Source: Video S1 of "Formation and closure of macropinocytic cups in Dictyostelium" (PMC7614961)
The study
The authors use lattice light-sheet microscopy and custom 3D image analysis to follow how Dictyostelium amoebae take up droplets of medium into large vesicles (macropinocytosis), and how the membrane lipid PIP3 and the actin cytoskeleton are organised while this happens.

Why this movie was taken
It is part of the basic description of macropinocytosis in the axenic laboratory strain Ax2, with no drug treatment, in a simple low-fluorescence medium. The cell expresses a PIP3 reporter (PkgE-PH-GFP, green) and an F-actin reporter (lifeAct-mCherry, magenta); overlap looks white. Left panel: fluorescence, shown as a maximum-intensity projection, so structures at different depths overlap. Right panel: the surface of the same cell rendered in 3D (grey), with green and magenta on it that appear to be the same two reporters. The printed clock runs from 0 s to 250 s over 113 frames, so about 2.2 s per frame. A scale bar is drawn under the right panel, but its length is not given.

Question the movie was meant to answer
How does the shape of the cell surface change over time during macropinocytosis, and where are PIP3 and F-actin relative to those changes?

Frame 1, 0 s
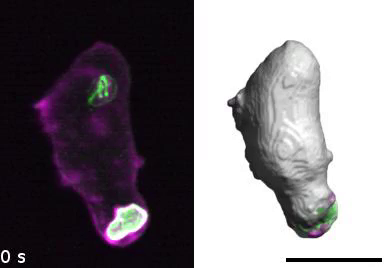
This *Dictyostelium* amoeba feeds by drinking: it raises a cup-shaped ruffle, closes it around medium and internalises the fluid as a macropinosome. Axenic strains such as Ax2 do this vigorously because loss of the RasGAP NF1 enlarges their Ras and PIP3 patches. In earlier work, active Ras and PI3-kinases maintain a PIP3 domain in the plasma membrane, while SCAR/WAVE and Arp2/3 drive actin polymerisation around its edge, pushing up a wall (PMC7616836). PkgE-PH-GFP reports PIP3 and lifeAct-mCherry reports F-actin, so the movie can test how each maps onto the changing surface.

The cell holds one large, lobed macropinocytic compartment at one end. PIP3 and a thick F-actin coat follow the same unbroken outline, and a separate thin actin cortex is visible outside part of it. The cup is therefore probably sealed or nearly so, although the rendered surface carries PIP3 here and the projection cannot show the last opening. The rest of the cortex carries only thin actin and a few richer protrusions.

Near the opposite end, PIP3 reporter marks bright folded strands within a faint rounded outline, with little actin inside it, while a faint F-actin arc crosses the cell at its edge beneath a smooth dome. This is probably a recently internalised vesicle with crumpled membrane, though another internal compartment is possible; its later behaviour should help decide.

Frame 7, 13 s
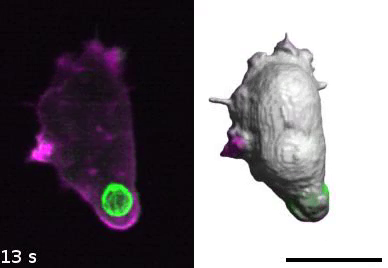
The cell is turning its large macropinocytic structure into a free vesicle. Within 13 s the compartment loses its F-actin coat, rounds from a lobed oval into a sphere and draws away from the cell tip, leaving a gap beneath a thin cortical actin layer. PIP3 hardly changes meanwhile and still rings the vesicle. In other *Dictyostelium* cups the membrane abruptly detaches from its F-actin scaffold when the cup closes, which suggests that the scaffold had held it under tension (PMC7616836). The rounding here fits that release, so this is probably a macropinosome, though sealing itself was not seen.

The older compartment's PIP3 strands condense and fade by about 9 s, supporting a maturing macropinosome. F-actin from the nearby arc gathers on its outer side at 4-9 s, as the smooth dome beyond it is replaced by actin-rich cortex. In other work PI(3,4)P2 rises on macropinosomes after closure (PMC7616836), which points to a 5-phosphatase, probably Dd5P4, though neither the enzyme nor its product is reported here.

The opposite end then extends actin-containing knobs and fine spikes, and the flank raises an F-actin-rich protrusion with slight PIP3 overlap, possibly a new ruffle.

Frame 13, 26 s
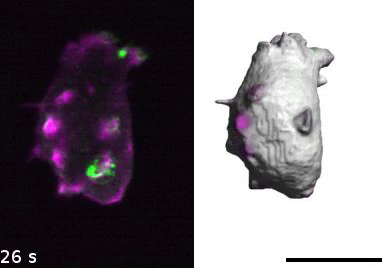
The newly internalised macropinosome is changing from a PIP3-ringed sphere into an actin-associated, crumpled compartment. It moves inward as the narrow cell end shortens, keeping its PIP3 shell until 20 s. F-actin then appears against one side at 22 s and spreads across it, while PIP3 breaks into bright strands and clumps by 26 s. The timing suggests actin-driven buckling, although shrinkage or overlap with actin at another depth remains possible. The folded strands resemble the older compartment's at 0 s, strengthening its identification as a macropinosome.

Meanwhile the cell probably starts a new cup on its broad face: a dimple opens and widens after about 17 s, with F-actin and, by 22 s, PIP3 at the same site. At the opposite end, a small PIP3 ring condenses into a persistent spot, possibly a tiny macropinosome. The flank protrusion suspected to be a ruffle instead retracts, and several F-actin foci with little PIP3 form along that side.

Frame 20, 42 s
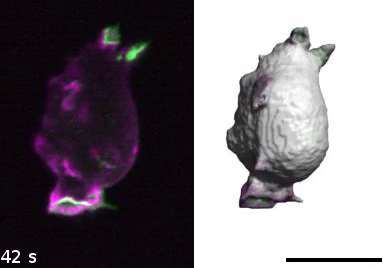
The cell launches a new macropinocytic cup from the corner beside its narrow end, where F-actin was already enriched at 26 s. An actin-rich collar pushes out mainly between 29 and 35 s, then widens more slowly. PIP3 joins it by about 31-35 s and becomes a bright band bordered by F-actin; by 42 s the rendered mouth is concave, with PIP3 inside and actin on its walls. This fits an open cup whose PIP3 domain organises the surrounding actin, probably through SCAR/WAVE and Arp2/3.

The dimple I took for a new cup instead becomes shallow by 31 s and disappears, losing both reporters without leaving an obvious vesicle, so it probably aborted.

The crumpled macropinosome bunches up beside actin, then loses most of its remaining PIP3 between 35 and 40 s, consistent with phosphatase action. At the opposite end, the small PIP3 spot halves in brightness between 27 and 31 s and is faint by 42 s, which supports a tiny macropinosome. Beside it, two small protrusions gain PIP3, one forming a cup-like tip; the other now carries little actin. The flank's foci weaken or merge into an actin-rich ridge with little PIP3.

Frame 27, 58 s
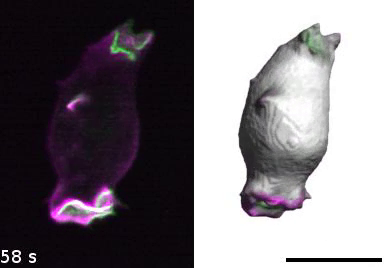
The cell is enlarging the cup at its narrow end and may be starting to close it. The mouth widens until about 49 s. The lip nearest the cell body then gains F-actin and folds over the PIP3-lined interior, leaving a narrower opening by 58 s. Arp2/3-driven polymerisation at the rim probably bends this lip inward, but the cup has not visibly sealed, and tilting could contribute to the narrowing. Beside it, PIP3 and actin curl into a small loop, probably a side lobe of the same cup.

At the opposite end, the two PIP3-rich protrusions become joined at their bases by about 53 s and now look like horns of one concave ruffle. Its PIP3 is strong but its actin weak, so the two reporters do not scale together.

The actin ridge on the flank tightens into a small pit or fold by 49 s, then a sharp crest where PIP3 joins actin. Most other flank foci and bumps disappear, and the crumpled macropinosome loses its remaining signal.

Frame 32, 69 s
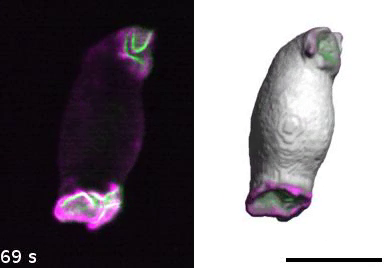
The cell is now holding two PIP3-lined cups open, one at each end, and has abandoned the ruffle between them. At the narrow end the mouth widens steadily after about 60 s, exposing a deep PIP3-lined cavity within a nearly continuous F-actin rim, so the inward fold I read as possible closure was not closure. The small side loop opens out and becomes harder to separate from the main cavity, supporting a lobe of the same cup.

At the opposite end, the horned ruffle becomes a rounder cup: its PIP3 sheets form nested curves, a lip bulges out on the body side from about 64 s, and F-actin strengthens around the edge. PIP3 was strong here before actin, as expected if the PIP3 domain recruits SCAR/WAVE to its border, though that step is not visible.

The flank crest loses PIP3 by about 62 s and most actin by 67 s, then flattens without leaving a visible vesicle. This order, opposite to that of the first macropinosome, suggests the signalling patch collapsed and actin disassembled after it.

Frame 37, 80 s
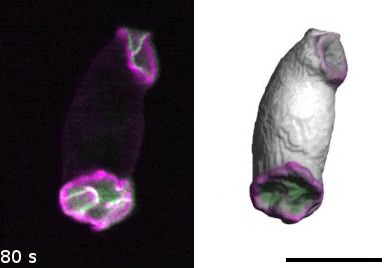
The cell is still enlarging both cups, and neither shows closure. At the narrow end the lip on the body side arches outward, mainly between 71 and 76 s, so the mouth gets taller and exposes more PIP3-lined membrane. F-actin now traces almost the whole rim, while the interior carries PIP3 with less actin. This fits Arp2/3-driven growth at the border of an expanding PIP3 domain, although some tilting toward the viewer could add to the opening. Curved ridges carrying both reporters persist inside, probably folds in the cup wall that divide it into lobes.

At the opposite end, the horned ruffle resolves into two hollows that share a wall: a tip-facing cleft, whose two PIP3 sheets meet in a V, and an oval dish facing the flank. F-actin strengthens along the dish's rim while its PIP3 thins, so actin has caught up with the early PIP3 patch. The PIP3 dimming could mean lower density or a sheet seen less edge-on.

Meanwhile the cortex between the cups stays thin in actin and makes no new ruffles, perhaps because the two cups compete for a shared pool of actin or its regulators.

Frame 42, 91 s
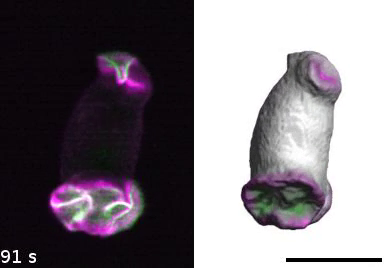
The cell is pulling back one hollow of its smaller cup while the large cup keeps spreading. At the opposite end, the dish loses PIP3 from about 82 s and its rim actin weakens from about 85 s. By 91 s F-actin marks the dish floor instead, where PIP3 has almost gone. The dish becomes shallower without a visible vesicle, so this part is probably aborting. Beside it, the tip-facing PIP3-lined V narrows and persists, with actin at its base, so the two hollows behave independently although they arose from one ruffle. That whole end retracts and the cell shortens by roughly a tenth.

The large cup's mouth widens sideways as its body-side lip flattens, perhaps through tilting or early inward folding, but it is not sealed. Internal ridges sharpen and carry both reporters, forming partitions, so actin here is not confined to the rim. These are probably wall folds supported by actin. A lobe with a PIP3-rich edge also swells outside the mouth, suggesting that the cup wall bulges there.

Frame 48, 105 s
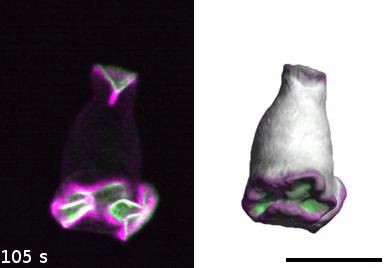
The cell is now drawing the lips of its large cup inward, probably beginning closure. From about 96-98 s the outer lip rises over the cavity while the body-side lip dips toward it, and by 105 s the mouth is constricted into lobes but still open. This favours the inward folding I suggested at 91 s, though tilt may contribute. The cup's PIP3 domain has also stopped growing: its projected area, which had risen steadily, stays level from about 91 to 103 s. In the stalled-wave model, cups close when the PIP3 domain stops expanding while actin keeps polymerising at the lip (PMC7616836), and this timing fits. F-actin thickens along the advancing lips. PIP3 stays inside, most clearly in a pocket near the flank that becomes almost encircled by actin-rich walls. The ridges could therefore divide the cup into several macropinosomes. The outer lobe keeps swelling and gains an actin-rich edge.

At the opposite end, the dish loses its actin by 98 s and flattens by 100 s without a visible vesicle, confirming that it aborted. The adjacent PIP3-lined V opens into a funnel, while an F-actin stalk with little PIP3 lengthens from its base. In other work, the formin ForG builds actin at cup bases (PMC5154761); it may act here, although a pinched cleft is also possible.

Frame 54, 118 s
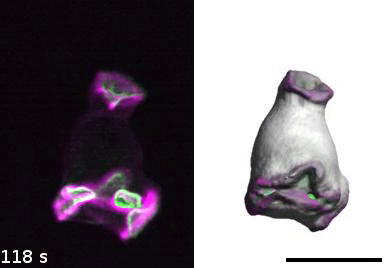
The cell is closing its large cup piecemeal, by bringing the lips together over separate lobes. The outer lip keeps rising toward the body-side lip, and after about 112 s the two end lobes narrow to slits while the central lobe stays open. The flank-side pocket contracts into a compact, almost continuous PIP3 ring. Only a small PIP3-lined gap remains at the surface by 118 s, so it is probably near sealing, not proven sealed. The lobe at the far side also flattens into a closed-looking PIP3 and actin outline. This strengthens the idea that wall ridges partition one cup into several macropinosomes, with Arp2/3-driven rim growth probably pushing the lips together.

At the opposite end, the PIP3-lined funnel widens into a round-mouthed cup with a raised F-actin rim, partly by tilting into view. Its PIP3 lines become fainter and broken, while the actin stalk shortens from about 109 s. The stalk was therefore transient and cannot yet distinguish formin-built base actin from a pinched cleft.

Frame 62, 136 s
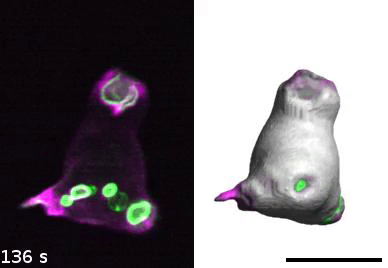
The cell has resolved its large cup into several macropinosomes, confirming piecemeal closure. The broad mouth is gone by about 127 s, and the central lobe shrinks to a round pore by 129 s. By 136 s at least five separate PIP3-ringed compartments lie beneath a mostly smooth surface. A PIP3-rich pit remains over the central one, so its sealing is less certain.

The compartments mature out of step. The compact pocket sheds actin first, by about 127 s, then dims sharply in PIP3 between 129 and 136 s, consistent with Dd5P4 acting after closure. The far-side pair, the outer lobe and the central compartment all stay PIP3-rich; their actin coats thin but still outline them at 136 s. Each vesicle therefore probably follows its own clock, set by when it sealed.

F-actin persists at the far-side corner, which draws out into a tapered spike after 127 s, perhaps from leftover cup lip.

At the opposite end, the PIP3 lines curl into a nearly circular outline and the actin rim becomes patchy. This cup may be starting to close; its actin stalk persists as a short basal focus.

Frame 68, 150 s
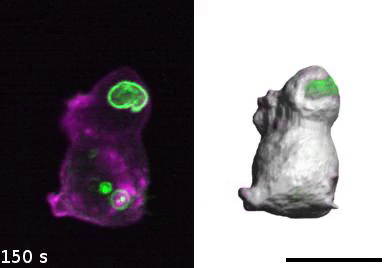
The cell finishes clearing its partitioned cup and probably seals the one at the opposite end. The macropinosomes lose actin in turn: the far-side pair and outer vesicle by about 141 s, the central compartment only by 145 s. The pit over the central one narrows as F-actin gathers on one side at 138-143 s and is gone by 147 s, so it probably closed last; it is still PIP3-rich at 150 s. A brief PIP3-lined dimple over a far-side vesicle at 138-141 s warns that a pit need not be an open pore. The far-side pair crumples, moves inward and loses most PIP3 by 147 s, probably through Dd5P4, while the larger outer vesicle rounds, leaves the edge and dims.

As the cups disappear, cortical actin recovers along the cell body, as expected if they had been competing for a shared pool. At 145 s a broad F-actin patch with little PIP3 also appears in the body and moves toward the outer vesicle by 150 s. It is absent from the rendered face, so it probably lies on hidden cortex.

At the opposite end, PIP3 completes a kidney-shaped outline beneath a dome of thin cortex while its actin fades by 147-150 s. That suggests sealing, but a PIP3-lined hollow remains at the surface, so closure is unproven. The far-side spike retracts, mostly after 145 s, while a knobbly F-actin protrusion grows on that flank.

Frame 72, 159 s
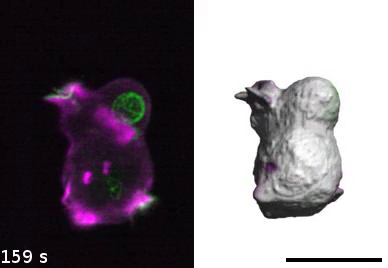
The cell has sealed the cup at the end opposite the partitioned one: the surface hollow shallows by 156 s and is gone by 159 s. The kidney-shaped compartment loses its fold between 154 and 156 s, then rounds into a sphere set back from the cortex, its PIP3 now about half as bright as at 150 s. F-actin gathers on its inward side from 154 s and forms a broad band along it by 159 s, so one-sided actin again lies beside a newly internalised vesicle.

The older macropinosomes crumple and lose most PIP3 by 156 s, while compact PIP3-poor actin foci appear nearby. These could be actin on maturing vesicles or cortical actin at another depth.

The cell is already starting again. The knobbly flank protrusion gains PIP3 from about 152-154 s and extends into a two-lipped beak, probably a new ruffle. At the corner beside the outer vesicle, where the broad actin patch has settled, PIP3 joins the actin and fine spikes extend, so this is probably an emerging cortical ruffle and not a coat on the vesicle.

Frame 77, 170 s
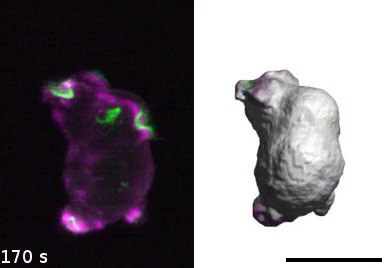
The newly sealed macropinosome shrinks from a sphere into a folded clump as it crosses from the outer to the inner side of the F-actin band. PIP3 gathers into bright spots at 161 s, actin overlaps the whole vesicle at 163 s, and the two separate by 165 s, when the outline is about a quarter narrower than at 154-159 s. This order fits actin squeezing the vesicle inward, though loss of fluid or membrane may contribute. The band stays behind near the cell edge as an arc beneath a shrinking dome of thin cortex, so it was probably not just a coat on the vesicle. PIP3 is still bright in the clump, probably because folding stacks the membrane.

The cell starts a new small PIP3-lined hollow where this arc meets the flank opposite the beak, clearly from about 165 s. The beak's lips broaden around a brightening PIP3 fold, supporting an early cup. At the other end of the cell, the corner ruffle beside the old outer vesicle loses PIP3 by 165 s and shrinks to an actin knob, probably aborting, while PIP3 joins actin at the opposite corner from 168 s.

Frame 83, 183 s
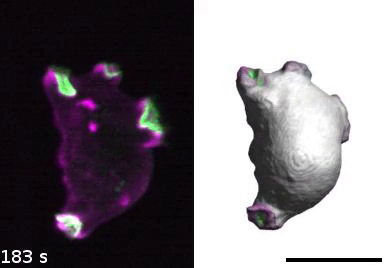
The cell has shifted to drinking through several small sites at once, with four PIP3 domains at the surface by 183 s. The beak swings outward and its PIP3 fold broadens into a wedge inside an open mouth, confirming an early cup. The hollow on the opposite flank also becomes a cup: its lip emerges by 174 s, lengthens along the edge, and its zigzag PIP3 line opens into a triangle edged by F-actin. At the other end of the cell, the corner where PIP3 joined actin hollows into a PIP3-lined mouth, mainly after 179 s. A knob beside the beak had actin first and gains PIP3 from about 179 s. The actin knob at the neighbouring corner retracts by 181 s, confirming that it aborted.

The folded macropinosome shows a small ring at 174 s, only about half as wide as the original sphere, so it shrank but kept a lumen. Macropinosomes are known to shrink and concentrate their contents as they mature (PMC6304743). Its PIP3 mostly disappears by 176 s, probably through Dd5P4. Compact PIP3-free actin foci then brighten nearby, perhaps WASH-driven actin, which in other work acts in the first minutes after internalisation (PMC6304743), though no vesicle outline confirms this. The arc and dome of the old cup smooth away.

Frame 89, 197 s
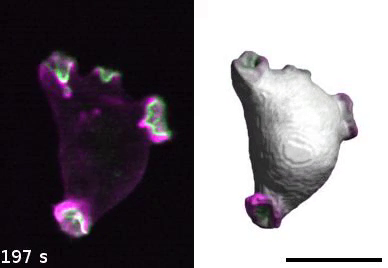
The cell is enlarging three of its four small cups. The cup at the opposite end gains F-actin steadily from about 188-190 s, mostly along its body-side lip, which thickens into a collar around a deeper PIP3-lined hollow. This fits Arp2/3-driven growth at the domain's border. The flank cup lengthens into an oblong outlined by PIP3, with F-actin richest at one end.

In the beak, the solid PIP3 wedge opens into a Y by about 190 s as the mouth rounds out, and the stem of the Y ends in a PIP3-bright bulb. By 192-194 s the bulb is a tiny PIP3 ring jacketed by F-actin. Its PIP3 falls to well under half by 197 s, but the ring remains visible, hanging from the Y by an actin-rich neck. A closed ring favours a small vesicle pinching off from the cup's base over a solid stalk of basal actin.

The knob beside it flattens, while its PIP3 brightens into a kinked line with actin along it, so the patch persists although the protrusion is low.

The inner actin foci cluster near 190 s, then largely disperse. Faint surface actin patches nearby at 188-190 s suggest some were cortical, weakening my WASH suggestion.

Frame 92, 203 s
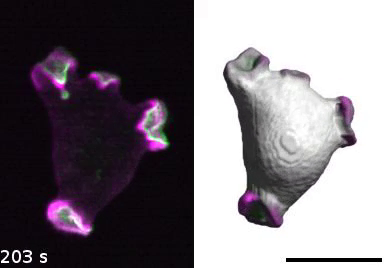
The cell appears to pinch off a tiny macropinosome from the base of the beak's cup while the mouth above stays open. The small ring still carries F-actin at 199 s, tightens through 201 s, and by 203 s is a PIP3-bright dot with less actin, set just below the PIP3 V. Its actin falls as its PIP3 reporter brightens, perhaps because the shrinking ring concentrates the membrane. Actin leaving before PIP3 matches the larger macropinosomes, so this favours a vesicle, although a thin connecting neck could be hidden. In other *Dictyostelium* cells, cups can close at the base in this way, releasing a macropinosome while PIP3 stays in the open cup (PMC7616836).

The low knob beside the beak gains more F-actin along its kinked PIP3 line by about 201 s and becomes a broad ridge. Its surviving PIP3 patch probably sustained Arp2/3-driven polymerisation, but PIP3 begins to weaken at 203 s.

In the flank cup, the outer lip bulges and gains actin, while a PIP3 fold crosses the cavity, perhaps beginning to divide it. At the opposite end, the cup becomes a slanted wedge with actin around more of its rim, but it remains open. The last inner actin foci disappear by 201 s.

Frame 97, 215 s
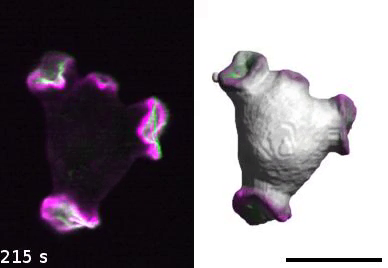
The cell completes delivery of its tiny macropinosome. The PIP3-bright dot moves away from the beak's cup by 208 s, dims at 210 s and is nearly gone by 212-215 s. Separation followed by rapid PIP3 loss largely settles the doubt about a hidden neck, and Dd5P4 probably again removes the lipid.

Having shed this vesicle, the beak's cup keeps growing. F-actin builds up along its body-side lip from about 206-208 s, the PIP3 V broadens toward an L, and more PIP3-lined cavity is exposed by 215 s. One cup can therefore release a vesicle from its base without closing its mouth.

At the opposite end, the cup widens and draws one corner into an actin-rich point, where PIP3 folds converge; it remains open. In the flank cup, the zigzag PIP3 fold straightens lengthwise, making the division I suggested at 203 s less likely; the walls may be coming together, or the cup turning edge-on. The recovering knob rounds into a small actin-edged arch but loses PIP3, so its fate remains uncertain.

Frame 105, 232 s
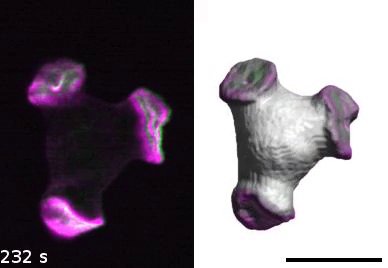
The cell has concentrated its drinking into three cups, giving up the fourth site. The knob beside the beak had already lost most of its PIP3; its F-actin shrinks away by 221-224 s and the cortex flattens without a visible vesicle. As in the flank crest, loss of PIP3 signalling probably ended support for Arp2/3-driven actin.

The beak's cup spreads into a broad oval, and its bright PIP3 fold shortens after 226 s to a small hook around a central pit. The face becomes shallower but stays open, perhaps because the fold is being drawn out as the cup widens. The flank cup broadens mainly after 224-226 s, exposing a long face with roughly parallel PIP3 folds between actin-rich edges. The straightening at 215 s was therefore more likely an edge-on view than closing walls.

At the opposite end, F-actin spreads from the rim across much of the cup by about 219 s and then holds steady. PIP3 there falls by about a quarter between 225 and 232 s, and its folds become less distinct. The two reporters are beginning to separate, and PIP3 fading ahead of actin has accompanied failing ruffles elsewhere in this cell, so this cup may be starting to fail; closure is also possible, but sealing is not visible.

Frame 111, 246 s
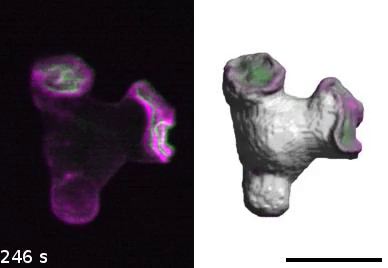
The cell abandons the cup at the opposite end and is left drinking through two. There, PIP3 fades first, mostly by 237 s, while F-actin still fills the cup. From about 234-237 s a smooth, actin-poor bulge swells beside the failing lip, and a faint F-actin arc becomes clearer behind it. The cup's actin then shrinks toward the tip and drops sharply between 241 and 244 s, leaving only this bulge, now a smooth dome with a thin cortex. No PIP3-ringed vesicle appears, so the cup aborted. PIP3 loss before actin repeats the flank crest's sequence and suggests that signalling failed first. The arc condenses into a small focus; it could be remnant cortex behind a bleb, like the actin scar that other *Dictyostelium* blebs leave (PMC9037949), or the edge of a PIP3-free compartment.

Meanwhile the flank cup's outer edge notches inward from about 237 s, as its body-side lip rises and PIP3 curves around a deepening hollow edged by F-actin. In the beak's cup, the PIP3 hook breaks into branching folds as the face deepens inside an actin rim. Both remain open.

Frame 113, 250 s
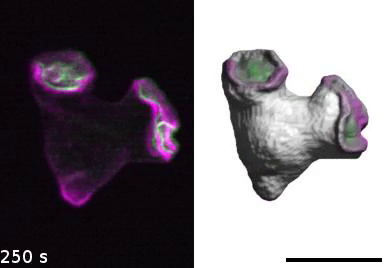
The cell is pulling in the end where it abandoned a cup. The smooth dome shortens and narrows at each step from 246 to 250 s, ending as a blunt cone. F-actin brightens around its tip without PIP3, while the focus on the arc behind it disperses by 248 s. This favours a bleb-like bulge over a PIP3-free compartment: in other *Dictyostelium* blebs, old cortex decays behind the bulge while new cortex assembles beneath the membrane. Myosin II probably drives the contraction, although shrinkage could itself concentrate the actin.

Both remaining cups are still open when the movie ends. In the beak's cup, the rim gains F-actin and PIP3 brightens along the body-side wall around a deeper cavity. In the flank cup, the outer notch narrows as its edges curl toward each other and a PIP3 fold arches over the hollow. This could begin local closure or partition the cup, as in the earlier large cup, but sealing is not visible.

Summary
The *Dictyostelium* amoeba drinks with cups built around PIP3 patches. In other work, Ras and PI3-kinase sustain the patch, while SCAR/WAVE and Arp2/3 build an F-actin wall at its border (PMC7616836). Here, a macropinosome sheds most F-actin by 13 s, then crumples beside actin and loses most PIP3 by 40 s, probably through Dd5P4.

The cell launches a cup at its narrow end at 29-35 s and enlarges it until its PIP3 area levels off at about 90-103 s. The lips then fold in, and the cup divides and seals piecemeal from about 105 to 147 s. At least five PIP3-ringed compartments are visible by 136 s. The cup at the opposite end seals by 159 s, and its vesicle shrinks to about half its width by 174 s.

The cell then runs four smaller sites by 183 s. One appears to release a tiny vesicle from its base at 197-208 s; two are abandoned by 224 and 244 s. Two cups remain open at 250 s. Closure is therefore only one outcome: several ruffles flatten without a visible vesicle.

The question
The movie answers this clearly for overall form and partly for closure. Cell surface shape changes from protrusion to concave cup, then either to constricted lips and smooth cortex or back to flat cortex. PIP3 lines the concave interior and F-actin is richest along the rim (69, 197 and 250 s), but actin also lies in internal folds (80-91 s) and cup bases (98-136 s). After internalisation, PIP3 rings the vesicles after most actin has gone (13 and 141-145 s). The closing sequence is best seen at 98-147 s; it starts as the PIP3 domain stops growing, as the stalled-wave model predicts. Exact sealing moments stay uncertain: projection overlaps depths, tilt mimics opening or narrowing, bright structures saturate the display, and this is one cell.

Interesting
1. The order of reporter loss may predict fate. Internalised vesicles lose actin before PIP3 (0-40, 127-147, 197-212 s), whereas several failing ruffles lose PIP3 first (62-67, 82-98, 203-224, 232-244 s). A vesicle in another movie of this study also loses actin first. Failed signalling may cause abortion. Moderately sure; test by scoring many cups with a fluid dye, and by acutely inhibiting PI3-kinase.

2. One cup can yield several vesicles. Wall ridges carrying both reporters seem to partition the large cup (91-136 s), and another cup sheds a basal vesicle while open (190-212 s). Base closure is described elsewhere in this organism (PMC7616836) and shown in another movie of this study, so I am fairly sure of both; test with dextran in the medium and depth-resolved segmentation to find necks.

3. Actin appears on one side of new vesicles as they crumple and move inward (22-26, 154-165 s; also beside the oldest one at 4-9 s). It could squeeze or push them. At the opposite end, however, the band remains as an arc beneath a thin-walled dome, as old cortex does behind a bleb, and macropinosomes also shrink by losing water and membrane (PMC6304743). Low to moderate confidence; test by measuring vesicle volume and actin contact in 3D, with acute Arp2/3 inhibition after closure.

